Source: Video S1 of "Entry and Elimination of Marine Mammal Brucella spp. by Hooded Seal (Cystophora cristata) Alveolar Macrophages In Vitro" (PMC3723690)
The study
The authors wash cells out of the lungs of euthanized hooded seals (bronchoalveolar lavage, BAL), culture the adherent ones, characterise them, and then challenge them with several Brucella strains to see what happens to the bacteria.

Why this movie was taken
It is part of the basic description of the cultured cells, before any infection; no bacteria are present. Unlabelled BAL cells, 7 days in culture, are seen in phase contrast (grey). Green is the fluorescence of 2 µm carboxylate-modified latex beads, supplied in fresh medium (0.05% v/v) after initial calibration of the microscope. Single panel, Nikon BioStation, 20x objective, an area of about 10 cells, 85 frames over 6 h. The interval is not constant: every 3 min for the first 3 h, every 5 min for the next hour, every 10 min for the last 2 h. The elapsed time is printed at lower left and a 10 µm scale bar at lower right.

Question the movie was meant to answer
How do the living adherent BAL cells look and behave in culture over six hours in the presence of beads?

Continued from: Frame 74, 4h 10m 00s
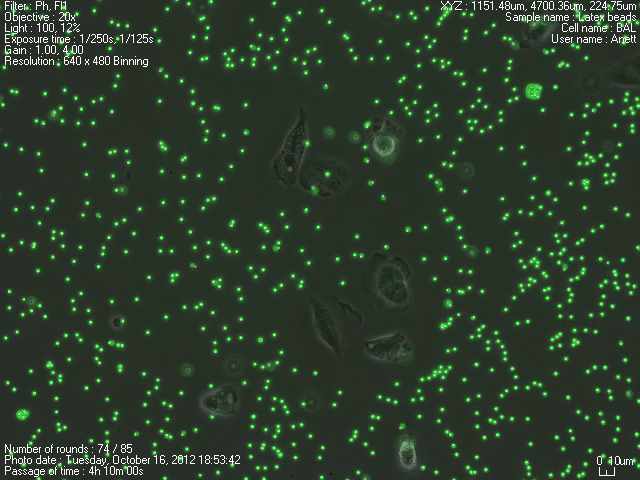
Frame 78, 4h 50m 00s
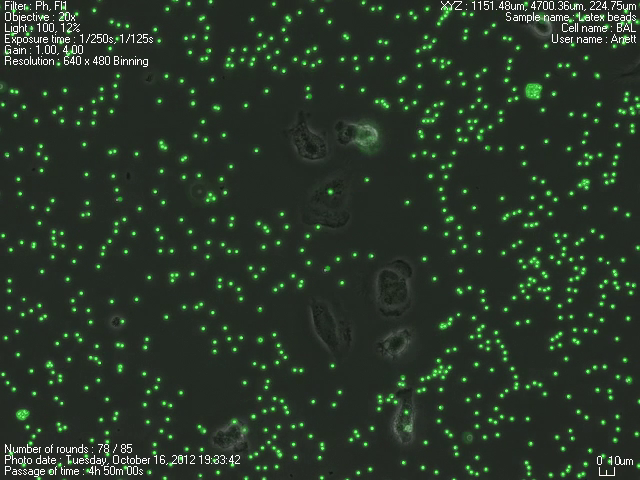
The broad cell remains a convincing bead carrier. It migrates about 15 µm away from the vacuolated cell behind a wide, thin lamella, and the single sharp bead stays over its granular body throughout. The beads at its lower margin at 4h 10m are gone by 4h 20m, so one cell can hold one particle firmly while losing others. Local receptor engagement probably decides each contact.

The upper phase-bright cell repeatedly reorganises its lobes. At 4h 30m it extends two lamellae with several sharp beads packed at the opposite side. By 4h 50m it directs one dark lobe toward the vacuolated cell and its load is diffuse over the rear body. Rearward actin flow or phagosome positioning behind the front could explain this. The lower cell elongates and advances about 20 µm, still loaded, its signal resolving into separate spots.

The vacuolated cell retracts, rounds and respreads without beads. The lower-left cell may be starting to retain: a bead at its upper end at 4h 30m moves about 15 µm with it by 4h 50m while nearby substrate beads stay fixed. Another bead at its flank is too recent to judge.

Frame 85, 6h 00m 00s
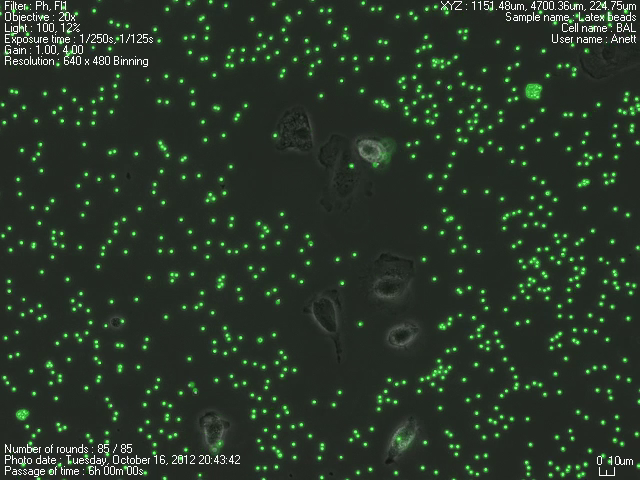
By six hours these cells remain highly motile, but only some carry beads, so a subset probably binds or engulfs them firmly. The upper phase-bright cell stretches bipolarly at 5h 10m, rounds within ten minutes and later extends small ruffles, keeping its load throughout. The lower cell does the same, and as it elongates again its signal resolves into separate spots. Repeated myosin-driven contraction does not dislodge this cargo, although surface binding is not excluded.

The broad cell migrates about 20 µm and overlaps the upper cell's edge. Its single bead travels with it but shifts from over the body to the margin, so that bead may be surface-bound rather than engulfed. The lower-left cell gains blurred signal along one side by 5h, largely leaves view, and returns with beads at its lower end, a probable new carrier.

The vacuolated, skirted and spindle cells keep remodelling without a load, as does the small lower cell, which draws out a long tail. Motility is thus general here, while retention is selective, probably reflecting receptor engagement or phagocytic readiness.

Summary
These lavage cells move by cycling between actin-driven protrusion and contraction, probably under Rac and Rho control, and their crawling brings them to beads settling on the substrate. Remodelling was already vigorous by 6 min. Beads arrived between 6 and 9 min. Many cells then contracted by 12 min and began respreading by 15 min; the elongated upper cell reversed polarity between 12 and 18 min. Early contacts mostly failed; by 27 min beads at cell margins had been left behind or displaced.

Lasting retention appeared in the lower cell between 45 min and 1h 12m, then in the upper phase-bright cell from 1h 18m. A third, very motile cell gathered beads over cleared ground at 3–4 µm/min until it left view by 3h 15m. The broad cell kept one bead from a shed row from 2h 03m to the end. Loads survived repeated rounding and stretching, suggesting firm binding or engulfment. The largest cell migrated to a bead aggregate, pushed it about 13 µm and left it. At 6h the upper and lower cells still carried their loads, the lower-left cell was a probable new carrier, and the vacuolated, skirted, small lower and spindle cells remained unloaded.

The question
The adherent cells are heterogeneous: broad and thin-skirted, elongated, or rounded and phase-bright. Many change between these shapes within minutes, and several contain prominent vesicles. They ruffle, reverse polarity, migrate and touch neighbours throughout six hours, with no visible division or clear death. Some keep beads; others repeatedly meet beads without lasting capture.

The movie answers clearly for shape and motility (0h, 18m, 2h 48m, 6h) and partly for beads. Retention and transport are convincing at 1h 45m, 2h 48m and 6h, and are compatible with macrophage-like phagocytosis. Without optical sections, internalisation is unproven, and behaviour alone cannot establish macrophage identity.

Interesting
1. Retention differs between cells sharing the same beads, and the broad cell kept one bead while losing others. Receptor levels, maturation or cell type could explain this. I am fairly sure of the difference, not its cause. In human alveolar macrophage-like cells, MARCO blockade cut latex bead binding by about 60% (PMC2527561). Inside/outside bead staining with macrophage markers and scavenger-receptor blockade, after checking reagents in seal cells, would test it.

2. Bead-poor ground persists around the central cells from 1h 12m to 6h, with well under half the bead density on either side, although several cells there show no load. Sweeping happens: the aggregate was pushed, and a small cluster beside the spindle cell was displaced about 30 µm. Carriers also collect beads. The clearing is clear; the balance is uncertain. Tracking every bead with faster confocal stacks, with cell-free fields and cytochalasin D controls, would separate these.

3. One cell holds large vacuoles for hours without lasting bead signal, suggesting that fluid uptake or vesicle fusion is separable from particle capture. My confidence is low, since this is one cell. Fluorescent dextran, a lysosomal dye and a macropinocytosis inhibitor such as EIPA, combined with beads, would test it.

